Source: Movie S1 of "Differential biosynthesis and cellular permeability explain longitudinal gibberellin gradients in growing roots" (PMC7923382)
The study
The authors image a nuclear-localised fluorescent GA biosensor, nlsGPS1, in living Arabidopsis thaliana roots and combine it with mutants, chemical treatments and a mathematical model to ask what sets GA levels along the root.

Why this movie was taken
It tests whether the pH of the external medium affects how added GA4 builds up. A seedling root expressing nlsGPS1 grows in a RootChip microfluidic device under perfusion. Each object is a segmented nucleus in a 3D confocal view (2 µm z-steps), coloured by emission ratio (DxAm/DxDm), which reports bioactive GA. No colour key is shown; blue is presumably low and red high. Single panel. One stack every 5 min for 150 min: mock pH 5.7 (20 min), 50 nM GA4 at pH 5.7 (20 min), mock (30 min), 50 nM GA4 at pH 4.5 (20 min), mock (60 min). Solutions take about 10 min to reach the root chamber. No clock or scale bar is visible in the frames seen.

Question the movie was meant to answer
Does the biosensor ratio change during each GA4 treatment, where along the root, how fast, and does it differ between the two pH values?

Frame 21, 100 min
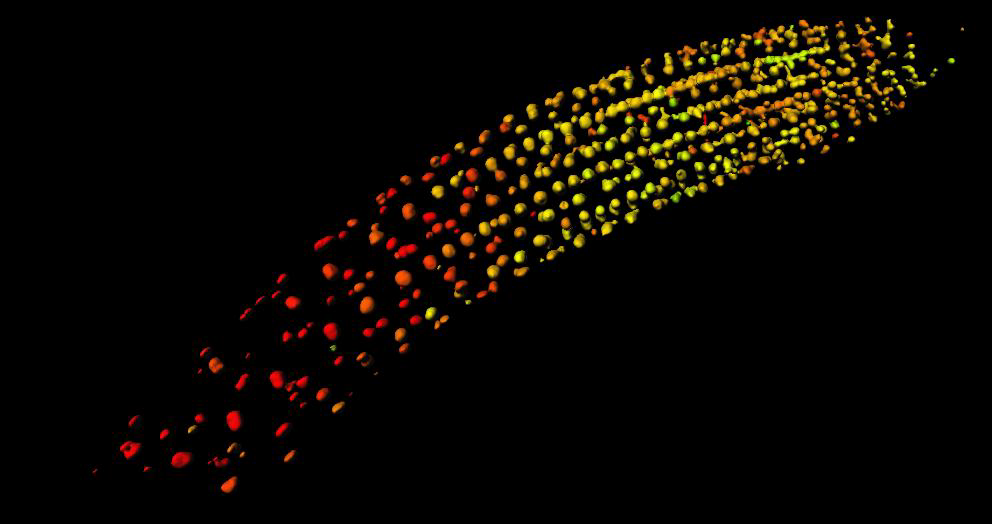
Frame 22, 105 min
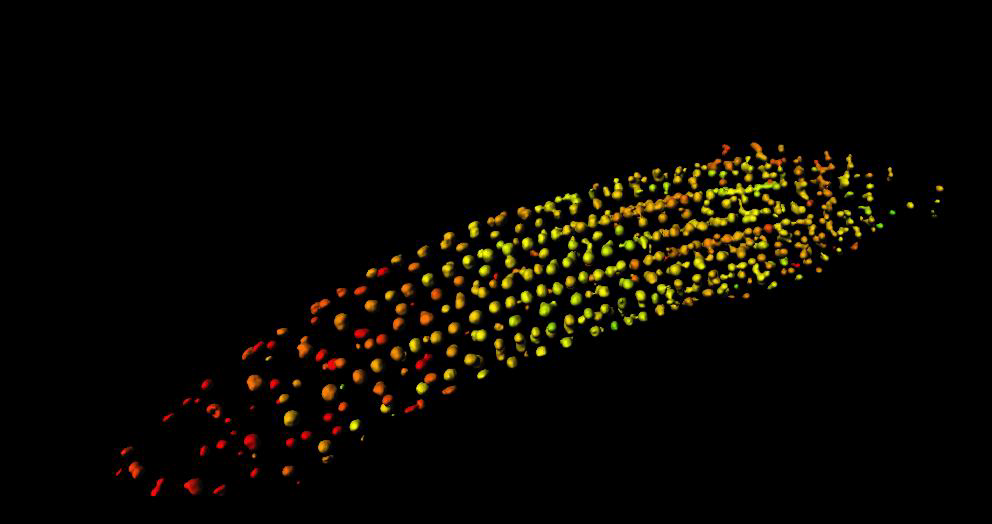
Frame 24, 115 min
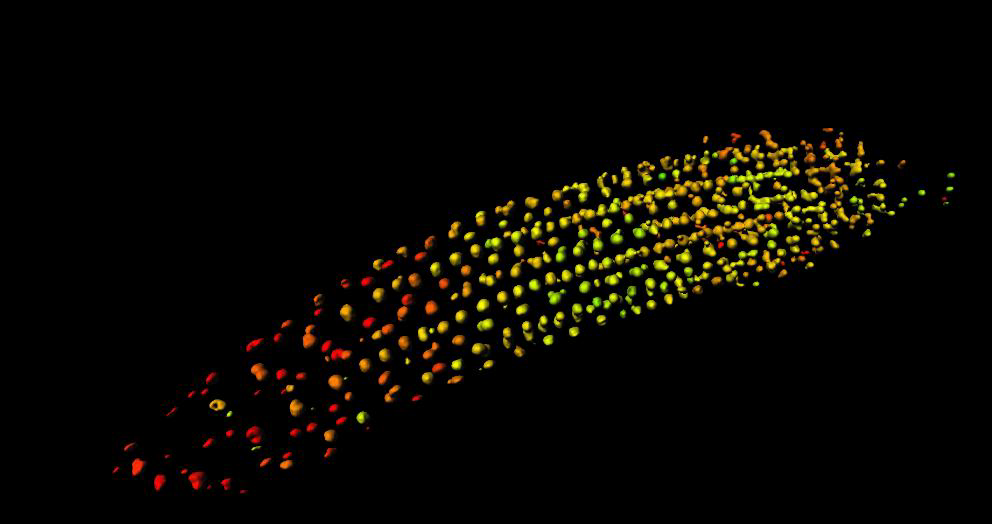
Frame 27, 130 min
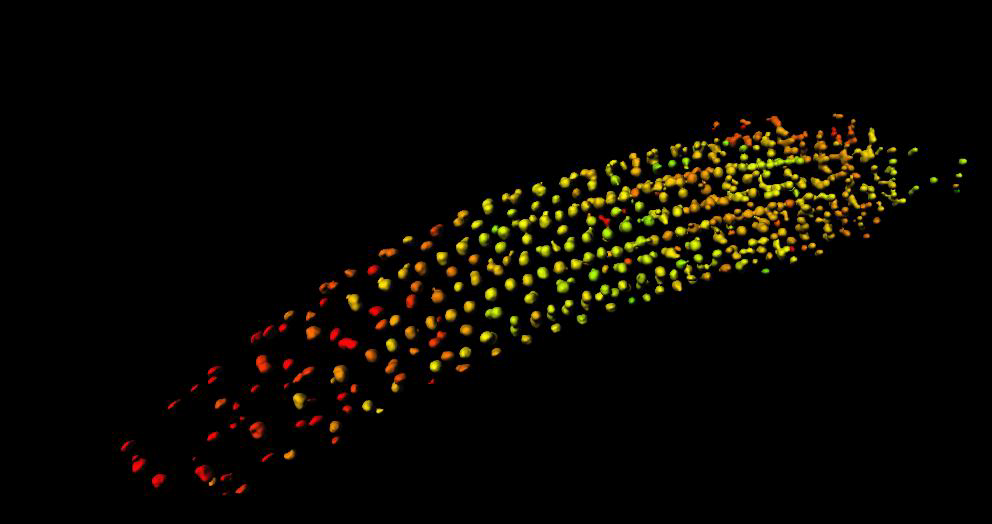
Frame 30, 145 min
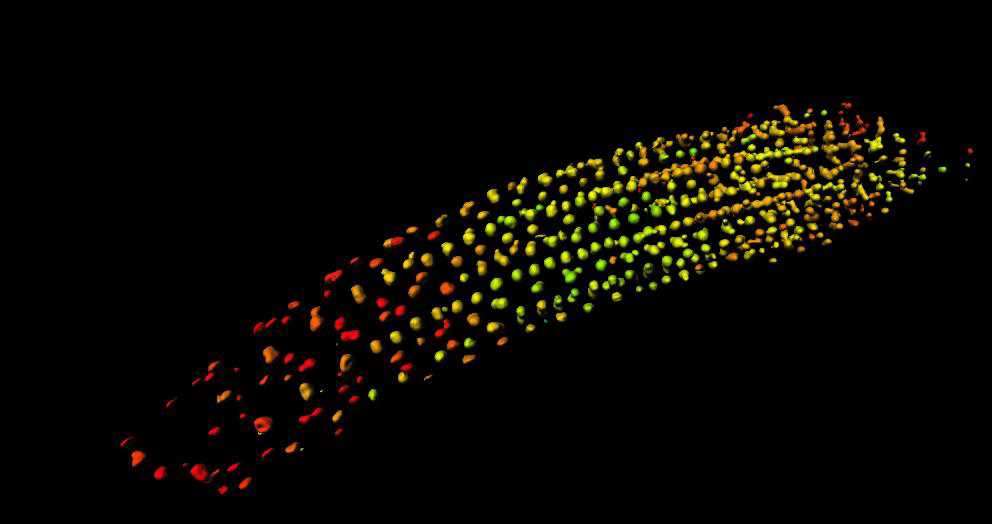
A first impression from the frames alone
The GA-sensor minimum moves from the meristem core to the transition zone after the acid pulse and deepens slightly. Seen: before and during GA4 at pH 5.7 the lowest ratios are in the crowded interior meristem files. After GA4 at pH 4.5 those files become high, and the lowest large group lies shootward of them, among rounder, more widely spaced nuclei. This trough is visible from 105 min and clearest at 135-145 min. Earlier tracking put the late fall at only 1-2% of the displayed range in most of these nuclei. Inference: once acid eases entry, the remaining profile may show where GA is lost, so the trough could mark local GA 2-oxidase activity, export, or dilution as cells enlarge. The companion root given acid first showed no dip, which raises a further guess: about an hour of earlier GA4 exposure may have primed breakdown there. One root and a small drift keep confidence moderate.

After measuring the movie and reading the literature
Late hormone low point shifts toward transition zone
In one root, after added gibberellin fills the dividing tip in acid medium, the lowest sensor reading ends up farther from the tip, near where cells start to elongate, but the shift and later fall are small and this slow-releasing sensor cannot show whether hormone is lost there.

What is missing comes first: there is one clear root, no non-responsive sensor, no mutant in this protocol and no raw data. Cause is therefore untested.

Roots take up added gibberellin unevenly; the dividing tip fills slowly, and acid medium removes that handicap. The first reader noticed that after the acid pulse the lowest readings sit farther up, near where cells begin to elongate. In Movie S1 that is in the pixels. The zone 240-360 pixels from the tip goes from level with the meristem at 85 min to 0.06 ratio units below it at 95 min and 0.125 below at 145 min. The minimum ends at 350 pixels (310-370). Among tracked nuclei at 200-400 pixels, about 64 of 74 fall between 105 and 145 min, against 10 of 22 nearer the tip. The low zone is seen in all strips across the root, though deeper on one side.

Several results narrow the claim. The trough starts at 95 min, not 105. More than half the shift came before the acid pulse. The fall also reaches beyond the trough. In the companion root given acid first, a test on all nuclei found no dip; centre-facing nuclei show a lag in three of five late frames, a choice made after looking, and they rise throughout. The mock root has no trough in six frames.

The movie cannot say whether hormone is lost locally. The sensor lets go of gibberellin slowly, which its makers say precluded depletion studies. The mock root, without hormone, fell as steeply in the same zone, although its meristem fell as well and S1's did not. In favour of breakdown, GA2ox6 transcripts are near absent in the meristem and high in the elongation zone, and later work places GA2ox action mainly there. Against it, ga2ox quintuple roots showed a normal added-hormone gradient, and this zone did not fall after the first pulse.

An appealing alternative, weak acid entry where the wall is most alkaline, also fails a check: the zone filled at least as fast as the meristem at first. What remains is that the meristem overtakes and settles higher, for reasons unknown. Priming is not excluded.

Fig. 4D and 4F show no such dip and the washout is not discussed in the passages read. The nearest paper is the source itself; only the late low point is new. It is small, and best treated as a lead for the faster sensor nlsGPS2.

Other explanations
(a) Local GA 2-oxidase breakdown (about 20%). For: GA2ox6 near zero in meristem, high in elongation zone (Fig. S3B); ga2ox heptuple loss raises elongation-zone GA most; the fall extends to 360-520 px. Against: ga2ox quintuple roots showed a normal added-GA gradient (Fig. S8); no fall in this zone after the first pulse (tracked medians +0.01 to +0.02 display units in 20 min); slow sensor.
(b) Optical depth, tissue sampling or a zone-specific sensor ceiling (about 15%). For: deeper on one side in S1, centre nuclei only in S2. Against: all strips in S1; no dip before treatment or in S3; S1 plateau is below the sensor maximum of about 3 (Fig. S1B).
(c) Weaker acid-driven entry because wall and surface pH are highest at the transition zone (about 5%). Against, from my own data: this zone filled at least as fast as the meristem at first (2.18 against 2.11 at 90 min in S1; 2.19 against 1.84 at 50 min in S2), so slow entry is not supported.
(d) Dilution or new unloaded sensor by growth (about 5%). Against: axial stretch 0.05/h there, 0.04/h in the meristem.
(e) Passive leak or export (about 5%). Against: no fall after the first washout; efflux not measured.
Priming by earlier GA4: not excluded. The S2 lag also appears only about an hour after first exposure. An unexposed root given acid last does not exist here.
Percentages are judgements.

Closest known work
Nearest opened: PMC7923382 (source): same movie and acid-driven meristem filling; left as new: the late low point in the washout frames.
PMC12684920 (opened by passages): GA2ox loss acts mainly in the elongation zone, nlsGPS2. Same zone-specific loss; differs: steady state, no pulse or washout.
PMC12318176 (opened by passages): GA2OX8 promoter strong from the elongation zone; GA2OX6/8 lower GA there. Differs: auxin treatment, endogenous GA.
PMC11449061 (opened by passages): slow reversibility of GPS1 precluded depletion studies; limits the late fall.
PMC10414970, PMC13384898 (opened by passages): highest surface/wall pH at the transition/early elongation zone. Same place; no GA.
PMC4857387 (NPF3 transporter): search result only, not opened.

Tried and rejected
My first version favoured weak acid entry at an alkaline transition zone; rechecking a check showed this zone fills at least as fast as the meristem, so it was demoted. First S2 profiles were spoiled by the colour bar and redone. All-nuclei S2 test: no dip; the centre-only test is post hoc. S2 frames 22 and 23 are identical, so they count once. Linear hue was replaced by colour-bar calibration. Tracks across 90-100 min gave implausible stretch and S2 early tracks gave negative stretch; neither was used. No micron scale was measured. Zone limits were chosen after seeing the S1 profile.

